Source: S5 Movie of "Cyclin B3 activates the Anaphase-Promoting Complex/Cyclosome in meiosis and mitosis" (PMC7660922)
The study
The authors ask what the mitotic cyclin CycB3, a partner of the kinase Cdk1, does in Drosophila meiosis and mitosis. They use mutant flies, eggs and embryos, and cultured D-Mel cells in which CycB3 is depleted by RNAi.

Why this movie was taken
It is one of a set following CycB, a different cyclin, in live D-Mel cells. CycB is a target of the APC/C, the ubiquitin ligase that marks proteins for destruction during mitotic exit, so its level is used as a readout of APC/C activity. This cell was transfected with dsRNA against CycB3; control cells in the set received dsRNA against a bacterial gene (KAN). Left panel: CycB-GFP (green). Middle: Lamin-RFP (magenta), marking the nuclear envelope. Right: merge. Spinning-disk confocal; Z-projection of 3 planes through the nucleus. Frames are 4 min apart; the printed clock runs from -48 to 384 min. The event used as time zero is not stated for this movie. Scale bar 10 µm.

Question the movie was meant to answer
In a cell depleted of CycB3, how do the amount and location of CycB-GFP and the appearance of the nucleus change over time?

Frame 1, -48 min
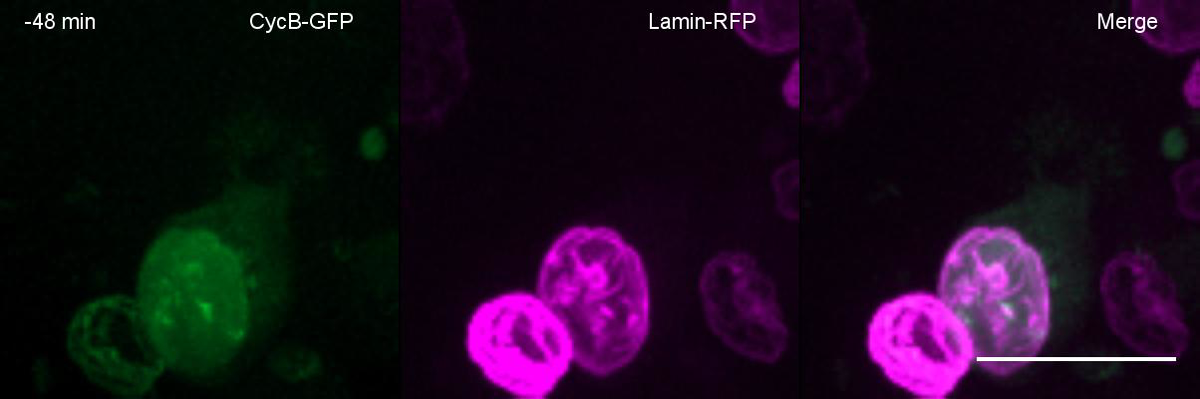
This D-Mel cell carries two reporters: CycB-GFP, an activator of Cdk1 and a substrate of the APC/C, and Lamin-RFP, part of the meshwork lining the nuclear envelope. In cycling cells generally, CycB builds up in the cytoplasm through G2, enters the nucleus around prophase and drives mitosis with Cdk1. The APC/C then marks CycB for proteasomal destruction, Cdk1 activity falls and nuclei reform. CycB-GFP therefore reflects a balance between synthesis and APC/C-dependent destruction. Here CycB3 has been targeted by RNAi, and the movie asks whether CycB is still removed, and what the nucleus does meanwhile.

At this point the cell holds CycB and has concentrated it in the nucleus, with a weaker cytoplasmic pool and a few brighter nuclear foci. The lamina still forms a closed but deeply folded rim, so the envelope has not visibly disassembled. Nuclear CycB inside an intact lamina would fit a cell approaching or in early prophase, but one frame cannot exclude a longer-lived or abnormal state, and chromosomes are unlabelled. The foci may be CycB on a nuclear structure; some coincide with lamin folds. The adjoining nucleus's lamina-shaped GFP signal is probably bleed-through from its very strong Lamin-RFP, so it is poor evidence for CycB there.

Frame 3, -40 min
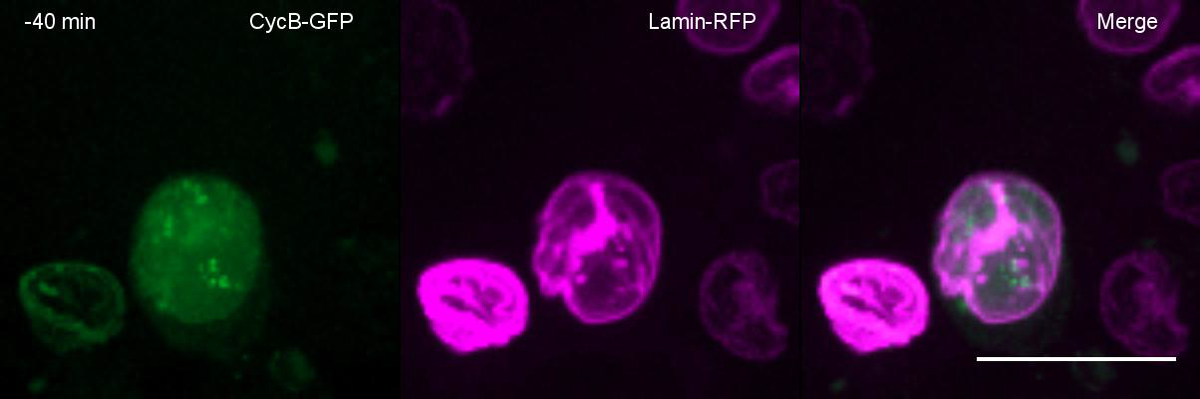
The cell keeps CycB in its nucleus over these 8 minutes, with no clear loss, so there is no sign yet of net APC/C-driven destruction. CycB's cytoplasmic pool now looks like a thin rim around the nucleus, whereas it earlier extended well to one side. More import could contribute, but the cell has probably also rounded up or turned, carrying cytoplasm out of the three imaged planes. Rounding would suit mitotic entry, though these loosely attached cells also move without dividing.

The lamina is being rearranged but not dispersed: its rim stays continuous while internal folds give way to a thick, branched lamin mass joined to the envelope. This could be deep infolding, perhaps from forces on the nucleus, or simply a new view of existing folds. CycB foci now appear as clustered small dots, many in lamin-poor nucleoplasm, which weakens the link with lamin folds. They may mark chromosomal sites such as centromeres, but no marker tests this.

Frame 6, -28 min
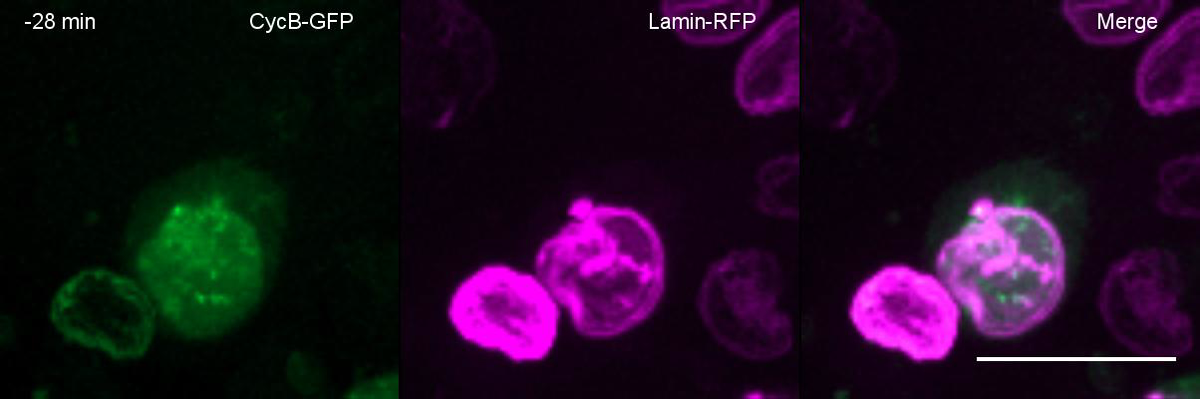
The cell still holds CycB in a nucleus enclosed by a largely continuous lamina, now 20 minutes after the first frame, with neither sustained CycB loss nor nuclear envelope disassembly. This duration is not by itself a sign of delay: a KAN control cell of the same set keeps CycB concentrated in a lamina-bound nucleus for more than 40 minutes before its lamina breaks up. A stable abnormal state remains possible. A broader cytoplasmic CycB pool is visible again on one side, so the thin rim at -40 min was probably a matter of cell orientation and is weak evidence for import or mitotic rounding.

The envelope is being actively deformed. A round lamin-rich body appears beside it at -36 min, lies apart as the nucleus indents deeply at -32 min, and touches it again by -28 min as the cleft becomes shallower. It may be a nuclear bleb or a lobe joined out of plane. At -32 min a lamin-poor CycB focus sits in the cleft, possibly a centrosome whose microtubules push on the envelope, though neither is labelled. CycB foci therefore exist outside the nucleus too, so they cannot all mark chromosomes.

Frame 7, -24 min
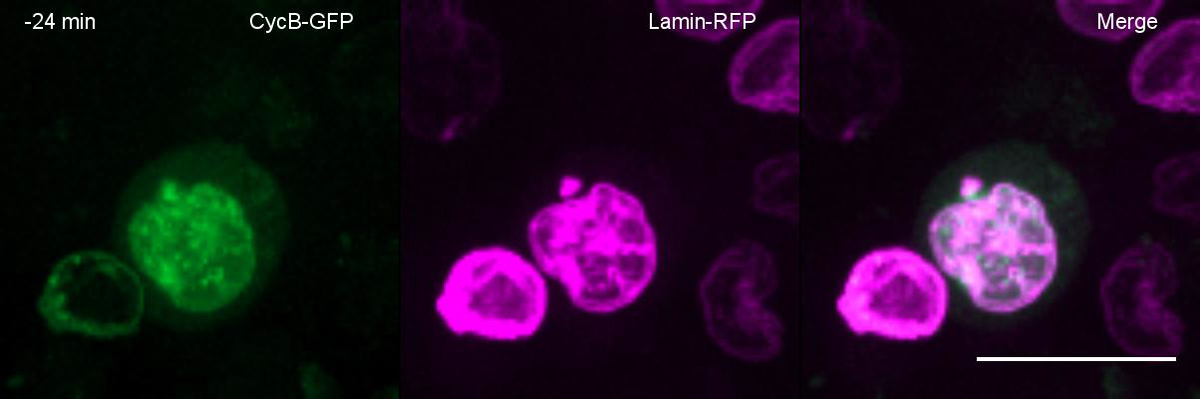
The cell now looks more convincingly like one entering mitosis: its nucleus is crumpling as a whole, while CycB stays high in it. The lamina has gone from a mostly smooth rim with one folded side to a scalloped outline, with thick lamin sheets dividing the interior. The rim is still closed, so the lamina is buckling rather than dispersing. Nuclear CycB looks somewhat brighter, which would fit continued import or compaction. Part of this may be lamin bleed-through from the denser folds, but there is certainly no sign of net destruction.

The cytoplasmic CycB pool now forms a faint, nearly circular halo around the nucleus, so the cell has probably rounded up. The lamina is indented on two roughly opposite sides, with CycB just outside it in each. This suggests two separated centrosomes whose microtubules push the envelope inward, as known from Drosophila prophase, though centrosomes are unlabelled. The small lamin body is again separated from the main nucleus in these planes.

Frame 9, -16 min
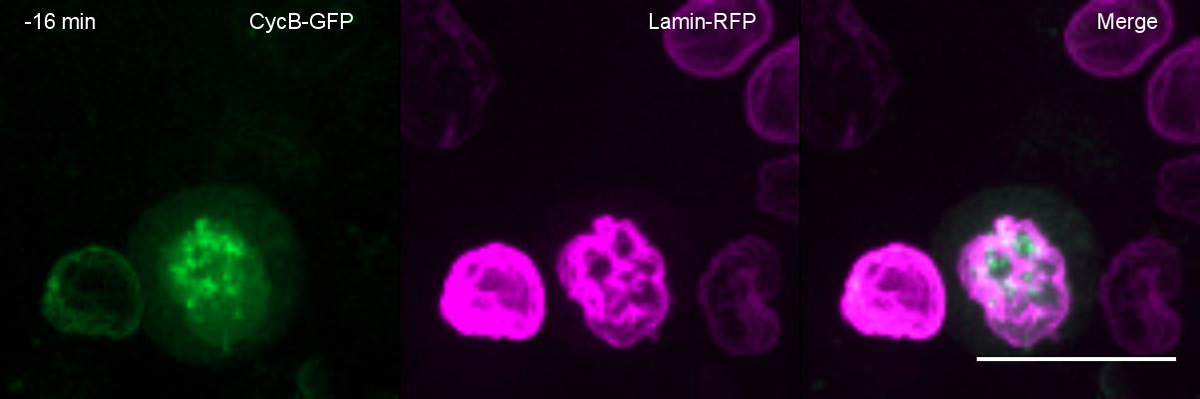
The cell appears to be in late prophase, gathering CycB from the nucleoplasm onto compact structures inside the nucleus. The diffuse pool that filled the nucleus falls from about two and a half times the cytoplasmic level at -24 min to about twice that level by -16 min, while the halo gains no CycB and the diffuse signal still stops at the lamin rim. The envelope is therefore not clearly leaky yet. In Drosophila S2 cells, nuclear membranes do stay around the nucleus into early prometaphase, with openings mainly at the poles and few pore complexes left (PMC6003134), so a slow leak is possible. Local destruction cannot be excluded, but redistribution fits better than wholesale APC/C-driven loss.

CycB is now concentrated in bright clustered foci, the strongest in lamin-poor pockets, so they are not lamin bleed-through. These are probably condensing chromosomes, perhaps kinetochores, where CycB is known to bind in prometaphase.

The lamina contracts into a smaller, more lobed shape, and the small lamin body rejoins it. A CycB dot just outside the envelope at -20 min, gone from these planes by -16 min, could be a centrosome.

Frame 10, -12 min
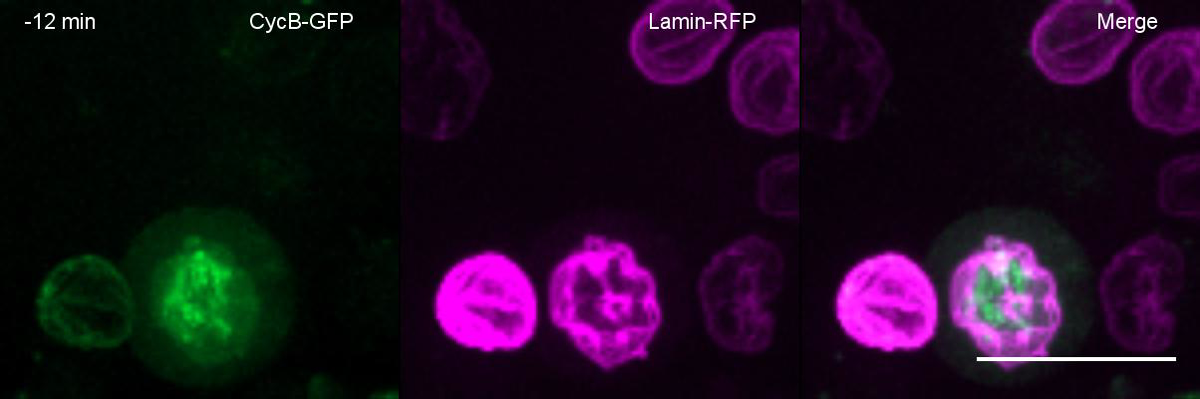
The cell is probably organising its mitotic apparatus inside a nuclear envelope that still largely encloses it. CycB, which sat in clustered dots at -16 min, now lies in elongated, tapered bundles running roughly side by side through the middle of the nucleus. CycB-Cdk1 is known to associate with spindle microtubules as well as kinetochores, and S2 microtubules enter the nucleus through polar openings while the membranes persist (PMC6003134), so the bundles could be an early spindle. They could also be CycB-coated condensed chromosomes being drawn together, since neither tubulin nor DNA is labelled.

The lamina opens up inside while persisting outside. Several small lamin-poor pockets give way to larger spaces holding the CycB bundles, yet a scalloped, largely continuous rim and some internal sheets remain. Lamin is therefore being rearranged faster than it is being dispersed.

CycB remains abundant, with the cytoplasmic halo undiminished. The diffuse nuclear pool is still about twice as strong as the halo and ends at the rim, so the envelope evidently still keeps the two apart to some extent. There is no sign of APC/C-driven destruction.

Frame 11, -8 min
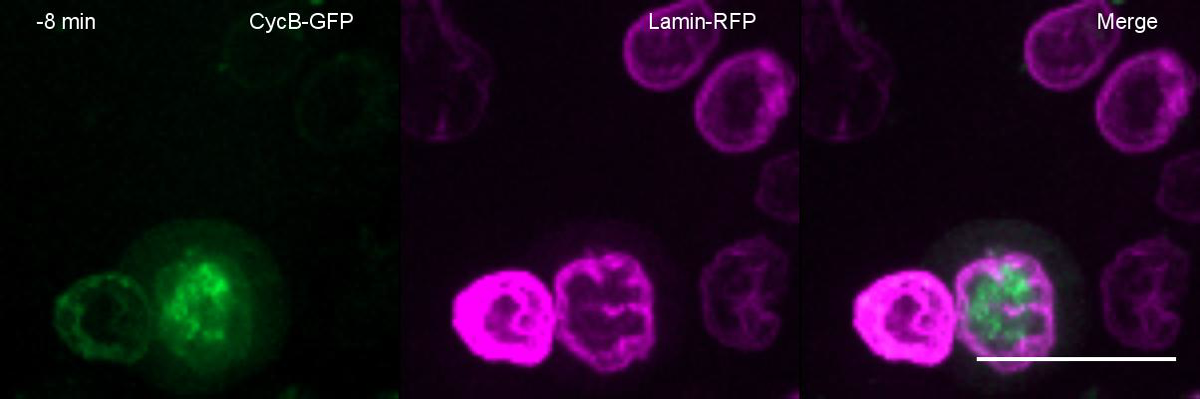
The cell is still in what looks like early prometaphase, with its lamina opening up further around the CycB-rich structures. The central lamin mass and most internal sheets are gone from these planes, leaving one strand reaching inward from the side away from the bright neighbour and a notch in the rim. The rim remains largely continuous, and cytoplasmic lamin rises only slightly, perhaps the first sign of dispersal. Most folds have therefore probably been pulled back or unfolded into the rim rather than dissolved, though rotation could add to the change.

CycB has lost its tapered, side-by-side arrangement and now occupies irregular clumps and short curved segments across the cleared space. This weakens my early-spindle reading at -12 min: a forming spindle should become more ordered, whereas condensed chromosomes or kinetochores being shuffled would look like this. A spindle seen at another angle is still possible.

CycB in the clumps and cytoplasm remains plentiful, giving no clear sign of APC/C-driven destruction.

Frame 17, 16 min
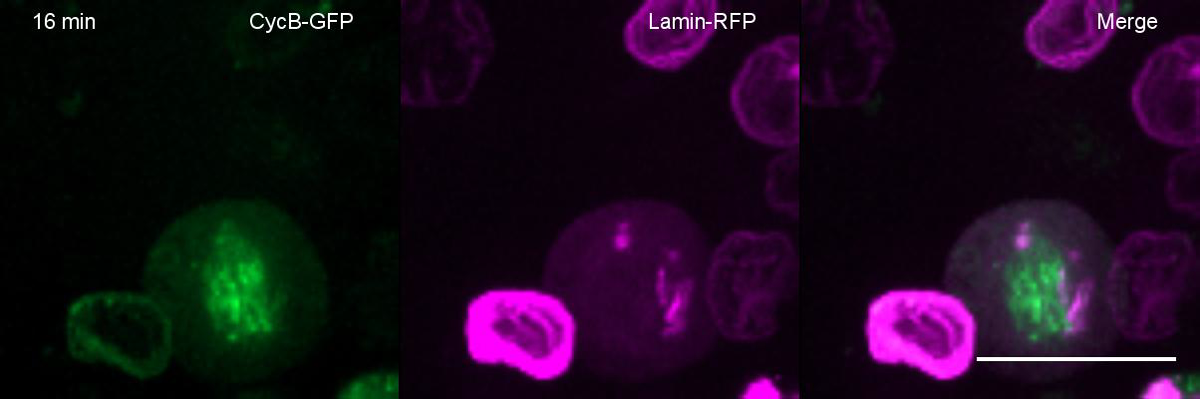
The cell dismantles its nuclear lamina and enters an open-looking prometaphase, with CycB still abundant. The rim stays almost closed until 0 min, splits into separate arcs by 4 min and is reduced to scattered remnants by 12 to 16 min. Diffuse cytoplasmic Lamin-RFP climbs steeply as the rim disappears, levelling off from 8 min, so lamin is now truly being dispersed, whereas earlier it was mainly refolded. Cdk1 phosphorylation of lamins is the known driver. One gap lies beside a bright CycB focus, possibly a spindle pole, so microtubule pulling may help tear the rim.

The diffuse CycB compartment inside the rim is still distinct at 4 min, then loses its edge as the arcs fragment, while cytoplasmic CycB rises modestly. The nuclear and cytoplasmic pools therefore seem to mix as the lamina goes.

CycB reorganises from irregular clumps into an elongated array of roughly parallel streaks and dots, with lamin remnants beside it and near one end. This ordering revives the spindle interpretation I weakened at -8 min, probably with CycB on spindle microtubules and kinetochores, though both are unlabelled. There is no clear sign of net APC/C-driven destruction. Lacking most CycB3 evidently does not prevent mitotic entry here, if the RNAi worked in this cell.

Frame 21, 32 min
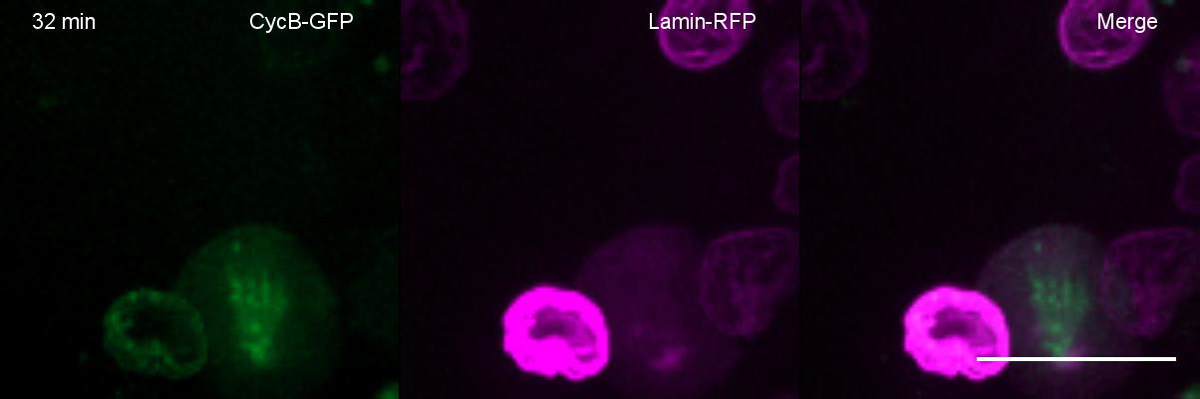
The cell has probably assembled a bipolar spindle and is in late prometaphase or near metaphase, without entering anaphase. CycB's crowded streaks sort into clearer parallel fibres by 24 min, look patchier at 28 min, then taper by 32 min toward a bright focus at one end, as microtubules would at a pole. A CycB dot lies beyond the other end, and a row of brighter dots crosses the array roughly midway. These could be the second centrosome and aligning kinetochores, though tubulin and DNA are unlabelled and an off-axis dot seen earlier makes the pole assignment uncertain.

Lamin remnants shrink to one patch near the focused end, while diffuse lamin remains in the cytoplasm, so dispersal is nearly complete.

CycB on the array falls by nearly half between 16 and 32 min, whereas the cytoplasmic pool drops only slightly. The cell's outline in these planes also shrinks, so a change of depth may explain much of it; partial destruction or redistribution remain possible. The array and cytoplasmic pool both persist. In the KAN control cell, spindle and kinetochore CycB has vanished 20 minutes after the same stage, and furrowing shows at 24 minutes while the rest declines. At 28 minutes after its lamina split, this cell is already later than that one control.

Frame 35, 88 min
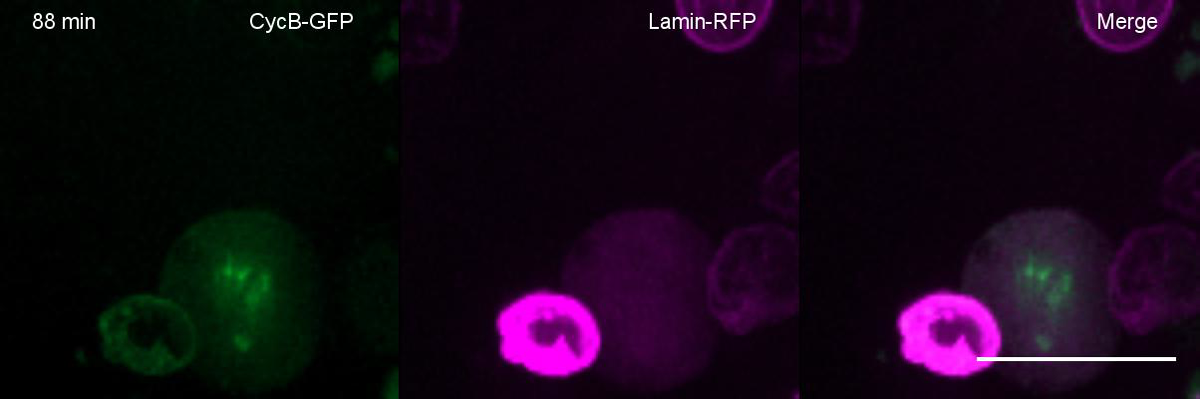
The cell is held in a prometaphase- or metaphase-like state, keeping CycB for the whole interval. About 70 minutes after its lamina dispersed, it shows neither anaphase nor a reforming lamina. The last lamin patch fades by about 52 min, leaving lamin diffuse throughout the cell, as expected while Cdk1 stays active. The KAN control furrows within about 25 minutes of losing its lamina, so mitosis here is prolonged by comparison. Lack of CycB3 may leave APC/C activity too low for anaphase, but a sustained spindle checkpoint would look similar.

CycB gathers into a strong focus by 48 to 60 min, probably a spindle pole, with streaks fanning away that may be kinetochore fibres. By 88 min the focus is weaker and the streaks are short, scattered clumps. The only hint of an opposite pole is a faint dot across the streaks at 84 min, so my bipolar reading at 32 min is less secure; a tilted or one-poled spindle is possible.

CycB on the spindle dims sharply at 44 min and again at 80 min but returns within 4 to 8 minutes each time, while the cytoplasmic level hardly changes. The spindle probably shifted out of focus rather than losing CycB to destruction.

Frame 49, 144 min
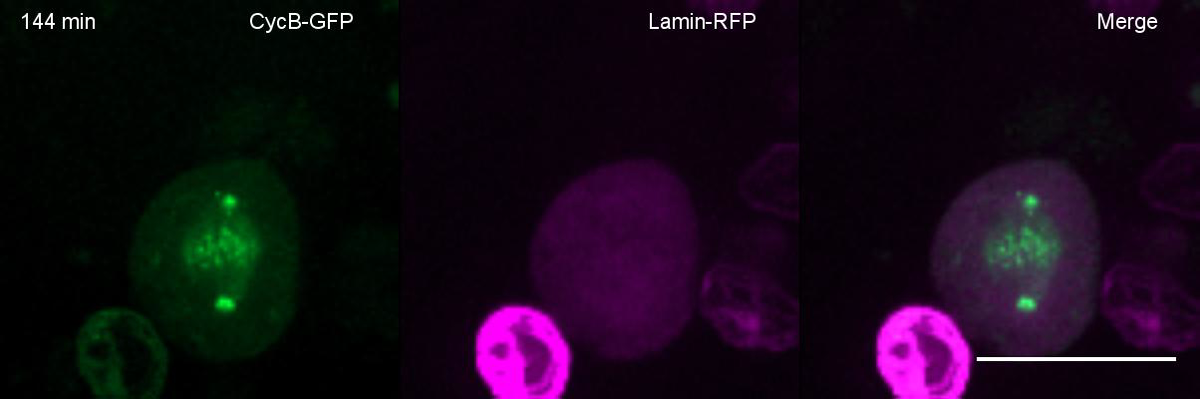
The cell now stands in a clearly bipolar, metaphase-like state and still does not exit mitosis. CycB stays on one pole from 96 min, with parallel streaks running toward it by 124 min. By 132 to 144 min a second CycB-rich pole lies opposite, about 5 µm away, and a broad band of CycB dots and short streaks sits midway, probably kinetochores and their fibres. The second pole most likely turned into the imaged planes, so the one-poled spindle I allowed at 88 min is now unlikely.

CycB remains plentiful on poles, mid-spindle and cytoplasm. The bright poles alone say little about APC/C activity: in Drosophila embryos CycB loss starts at the poles, but in S2 cells the centrosomal pool is the most resistant and lasts well into anaphase (PMC6706241). The steadier evidence is the cytoplasm, whose CycB has not fallen since about 50 min, together with the retained mid-spindle signal. Lamin is still diffuse, with no separating chromosome masses, about 130 minutes after the lamina broke down.

Spindle bipolarity therefore does not appear to be what is missing. Insufficient APC/C activation fits, but a few unattached kinetochores sustaining the checkpoint could look identical.

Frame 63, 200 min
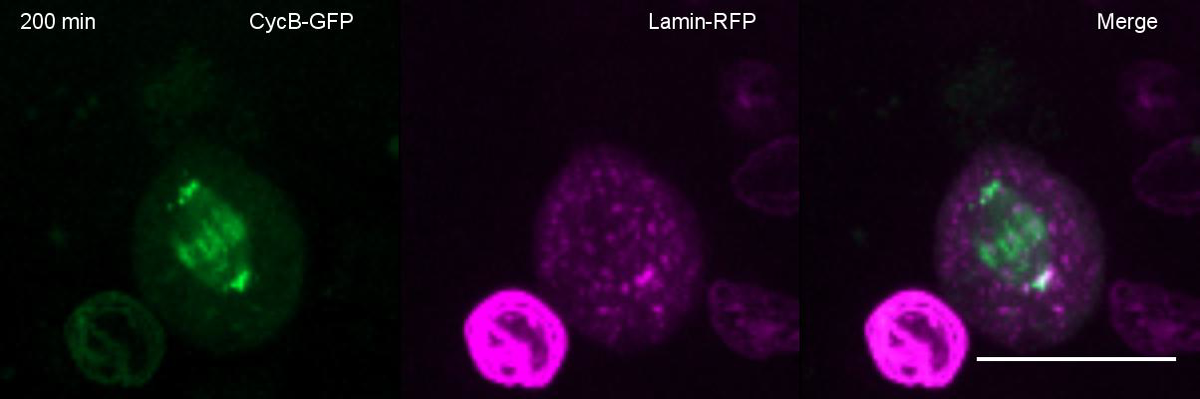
The cell remains arrested with a bipolar spindle, but its dispersed lamin begins to cluster while CycB is still high. Lamin is nearly uniform until 164 min, speckled from 168 to 172 min and strongly punctate at 180 to 184 min; the puncta fade at 188 to 192 min and return by 200 min, so they may be reversible or shifting through focus. They lie mainly outside the spindle, and a cluster sits beside one pole from about 168 min and grows brighter by 200 min, perhaps carried along microtubules by dynein. Clustering could reflect partial lamin dephosphorylation or binding to membranes during the long arrest. With no rim around the chromosome region, it is not nuclear reformation.

CycB persists on poles, mid-spindle streaks and cytoplasm, each at about its 144 min level. The spindle tilts but its poles stay 5 to 6 µm apart, so neither CycB destruction nor anaphase elongation is evident. One CycB-rich pole splits into several dots from about 160 min, perhaps through centriole separation or pole fragmentation, both known in prolonged mitosis. Nearly 190 minutes after lamina breakdown, a severe block to anaphase looks increasingly likely, though the checkpoint explanation remains open.

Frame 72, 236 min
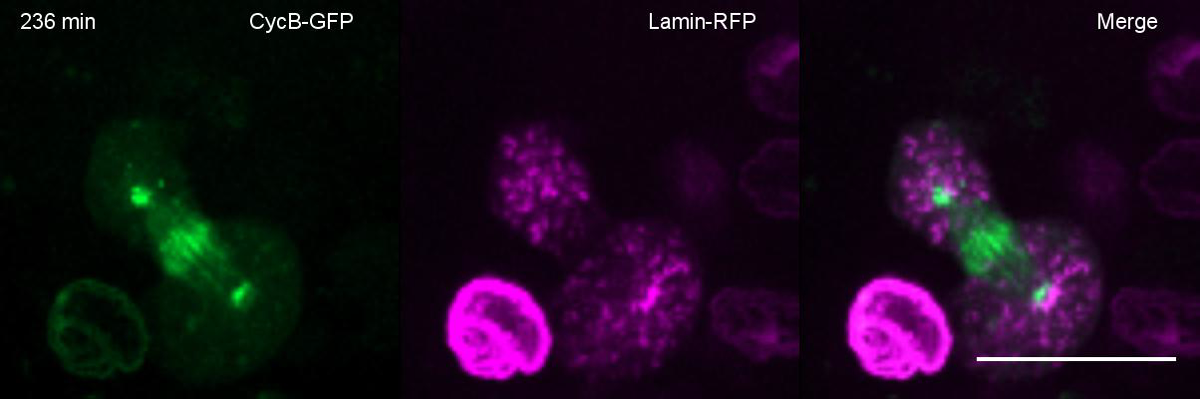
The cell begins to constrict around its spindle while keeping CycB, so shape changes resembling mitotic exit have come apart from cyclin destruction. An indentation is visible by 224 min, and a waist by 232 min deepens to leave two unequal lobes, one around each pole. The poles move from about 5.7 µm apart at 208 min to 7 µm at 236 min. This resembles anaphase B and furrowing, which high Cdk1 activity normally restrains in other cells, so Cdk1 may have fallen despite CycB persisting. Abnormal cortical contraction squeezing and stretching an arrested spindle is as plausible: another CycB3-depleted cell of the set, with labelled chromatin, elongates while most of its chromatin stays mid-cell.

CycB stays on both poles and condenses into a denser bundle of streaks in the neck, and cytoplasmic CycB is unchanged. The KAN control differs: its spindle and kinetochore CycB is gone before it furrows. The streaks may be compressed spindle microtubules; no two separating sets are evident, and without a DNA marker anaphase is unproven.

Lamin puncta almost vanish at 208 min, apart from the cluster at one pole, then return coarser and concentrate in the lobes, with strands near that pole but no nuclear rim. The split pole from 200 min is compact again, so lasting fragmentation is unlikely.

